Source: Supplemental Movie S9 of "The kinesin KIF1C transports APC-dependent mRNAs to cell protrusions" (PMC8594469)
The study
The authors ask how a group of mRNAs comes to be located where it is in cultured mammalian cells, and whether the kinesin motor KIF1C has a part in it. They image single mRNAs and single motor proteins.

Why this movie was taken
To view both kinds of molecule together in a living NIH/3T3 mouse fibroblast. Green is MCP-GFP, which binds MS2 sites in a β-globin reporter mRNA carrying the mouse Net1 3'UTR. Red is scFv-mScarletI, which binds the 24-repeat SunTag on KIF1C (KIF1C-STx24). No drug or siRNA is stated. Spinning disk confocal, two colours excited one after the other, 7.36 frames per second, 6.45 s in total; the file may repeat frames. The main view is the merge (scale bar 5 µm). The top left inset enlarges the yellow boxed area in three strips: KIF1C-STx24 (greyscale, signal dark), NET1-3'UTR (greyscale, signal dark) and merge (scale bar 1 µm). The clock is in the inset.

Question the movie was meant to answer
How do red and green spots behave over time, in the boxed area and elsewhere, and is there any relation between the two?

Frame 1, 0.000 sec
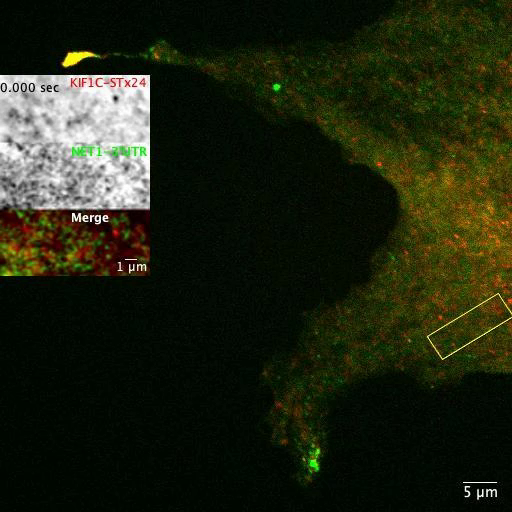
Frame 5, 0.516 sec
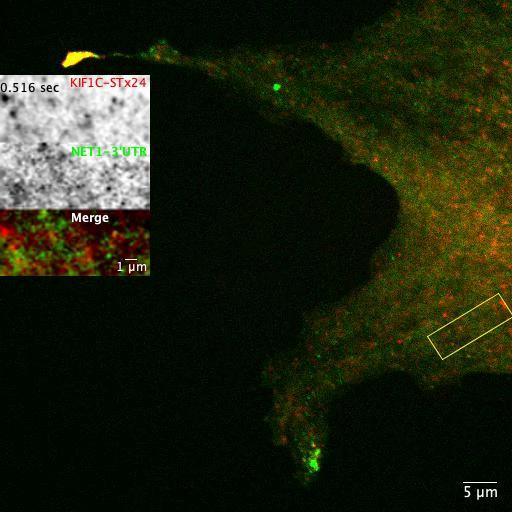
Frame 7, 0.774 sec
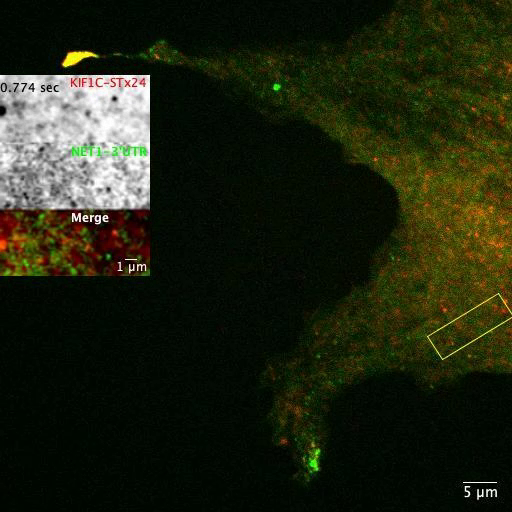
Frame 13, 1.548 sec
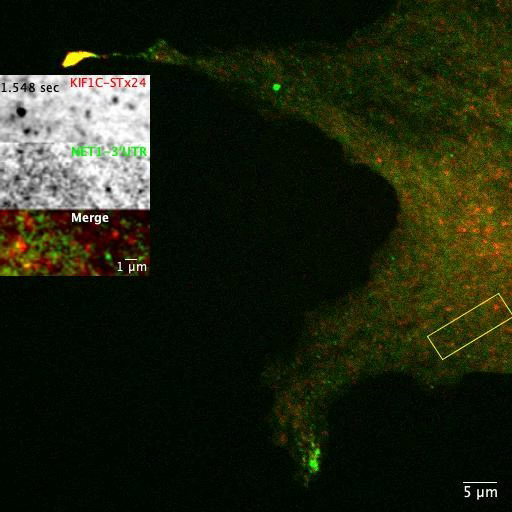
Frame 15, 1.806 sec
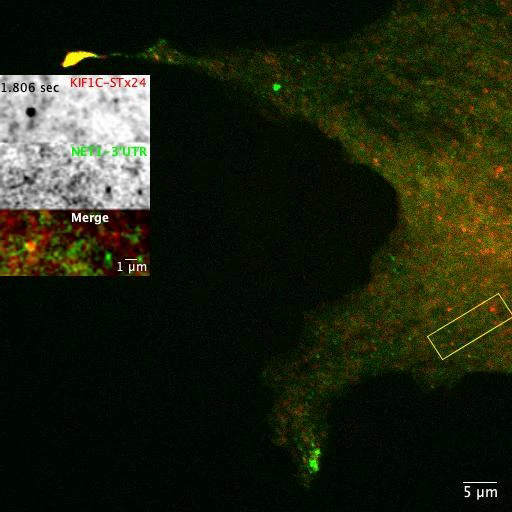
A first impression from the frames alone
Two protrusions of one cell store KIF1C and mRNA in different proportions. Seen: the thin tip is very bright for both molecules throughout, while the end of the broader protrusion has a strong mRNA cluster with much less KIF1C. Known: Net1 3'UTR reporters can form clusters at protrusion tips. Inference: mRNA anchoring may outlast motor presence, or the protrusions may differ in age or retraction state. Saturation prevents a true ratio at the thin tip, so shared volume or trapped probe could contribute there.

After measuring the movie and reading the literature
Two cell tips, unequal motor-to-mRNA brightness
In one mouse fibroblast the end of a thin extension is off the display scale for both the KIF1C motor and the mRNA, while the end of a broader extension holds a bright mRNA cluster with relatively less, but not absent, motor; clipping means the true ratio at the thin tip, and any cause, remain unknown.

The test this claim most needs, an unsaturated ratio at both tips with a volume or free-probe control, cannot be run on these files. What follows is one cell, one tip of which is clipped.

Fibroblasts send mRNAs such as Net1 to protrusion ends on the kinesin KIF1C. The question is whether two protrusions of one cell hold motor and mRNA in different proportions.

The ends look different throughout the 27 distinct images (each doubled). The thin tip is at the display ceiling in both colours, so its ratio of 1.04 is meaningless. The broad end has a nearly steady mRNA cluster with red/green 0.42, against 0.68 around it and 1.0 in the shaft. The unclipped rim of the thin tip is redder (1.1-1.5) than the broad cluster's (about 0.5), a weak argument after blur and colour compression.

"Much less KIF1C" is too strong as absence: red at the broad cluster is 3.7 times its surroundings, green 6 times. Bleed-through does not explain it, since an isolated green spot gives 0.11 against a slope of 0.31 in the cluster. KIF1C is enriched at both ends; the broad end is relatively richer in mRNA.

S10, the one other two-colour movie, has a tip pair at 0.73 and 0.25 without clipped pixels, and 12 of its 16 green spots carry almost no red, so bleed-through is not the source. Its field seems to hold overlapping cells, so it is not an established same-cell repeat. S1 and S5 lack the motor channel.

The proposed causes, anchoring outlasting the motor, age or retraction, are untested; neither end visibly moves in 6.45 s. Against my reading, the thin-tip rim ratio resembles that of the cell body (1.26), as a bulb of ordinary cytoplasm would. Thickness alone is less likely, as the tip is at least 2.1 times the brightest body in view in red, but the nuclear region is out of view and trapped probe is not excluded. A shed fragment is possible, though a beaded filament joins it.

The paper says both molecules accumulate in protrusions and that KIF1C stays with clusters, is needed for them, and may become an anchor. Figures 6B and S6B show, in 2 of 2 fixed cells, protrusions with different red/green balance by eye; Figure 6C crops out the thin tip. Earlier work links clusters to retraction; later work reports KIF1C condensates. I found no tip-by-tip ratio in print.

Verdict: a plausible, under-measured variation on known behaviour.

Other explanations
1. Clipping alone; tips do not differ. For: thin tip at ceiling in both. Against: its rim is redder than the broad rim; S10 pair differs without clipped pixels. About 15-20%.
2. Thick bulb, or trapped free scFv and MCP. For: rim ratio 1.1-1.5 close to cell body 1.26. Against thickness alone: tip red is at least 2.1x and green at least 2.7x the brightest smoothed body in view (249 vs 120; 239 vs 87), but the thick region near the nucleus is out of view. Trapped or concentrated probe is not excluded. About 25-30% as main contributor; overlaps with the best explanation.
3. Shed, dying or autofluorescent fragment. For: uniform saturated block; Fig 6A has bright yellow bodies outside cells. Against: a beaded filament joins it to the cell. About 15%.
4. Bleed-through makes all the red at the mRNA-rich tips. Against: S9 slope 0.31 vs 0.11 at a green spot; S10 green tip 0.25 while 12 of 16 spots are about 0. For: parts of the S10 green tip are as low as 0.08-0.17. About 5-10%.
5. Anchoring outlasting the motor, or age/retraction (first reader). No direct evidence; motor persists in the broad cluster. About 15%.

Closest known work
Nearest: PMC8594469 (source, opened): same cells and probes, both molecules at tips, unequal balance visible in Figs 6B and S6B but not quantified or remarked on in the passages read. Left as new: only the measured ratios here.
PMC6639073 (eLife 2019, opened, passages): mRNA clustering and silencing at retracting protrusions; no KIF1C comparison found.
PMC11294625 (EMBO J 2024, opened, passages): KIF1C condensates in protrusions enrich mRNA; no comparison of two tips of a cell found.
PMC12002053 (Cell Rep 2025, opened, passages): KIF1C accumulates in peripheral RNA clusters while CNBP-KIF1C association is not seen there; no tip-to-tip ratio.
PMC10111864 (Genes Dev 2023, opened, passages): KIF1C protein is in protrusions regardless of its own mRNA's localization; no ratio.

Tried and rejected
Direct ratio at the thin tip: rejected, clipped. Tip kinetics: no useful change in 6.45 s. S10 yellow-tip red falls (134 to 114, first vs last five images), but ten-image blocks wander (133.5, 127.6, 131.5, 132.8, 120.8), so no motor loss is claimed. Red distal cap of the S10 yellow tip (last bin 1.09 vs 0.58-0.87): seen, but a 0.5-0.75 px channel offset there makes a shift possible. Misregistration in S9: at most 0.25 px, rejected as cause. My earlier estimate that the tip is over three times the body was lowered to at least 2.1x in red after measuring the brightest body region. Figure insets judged by eye only.

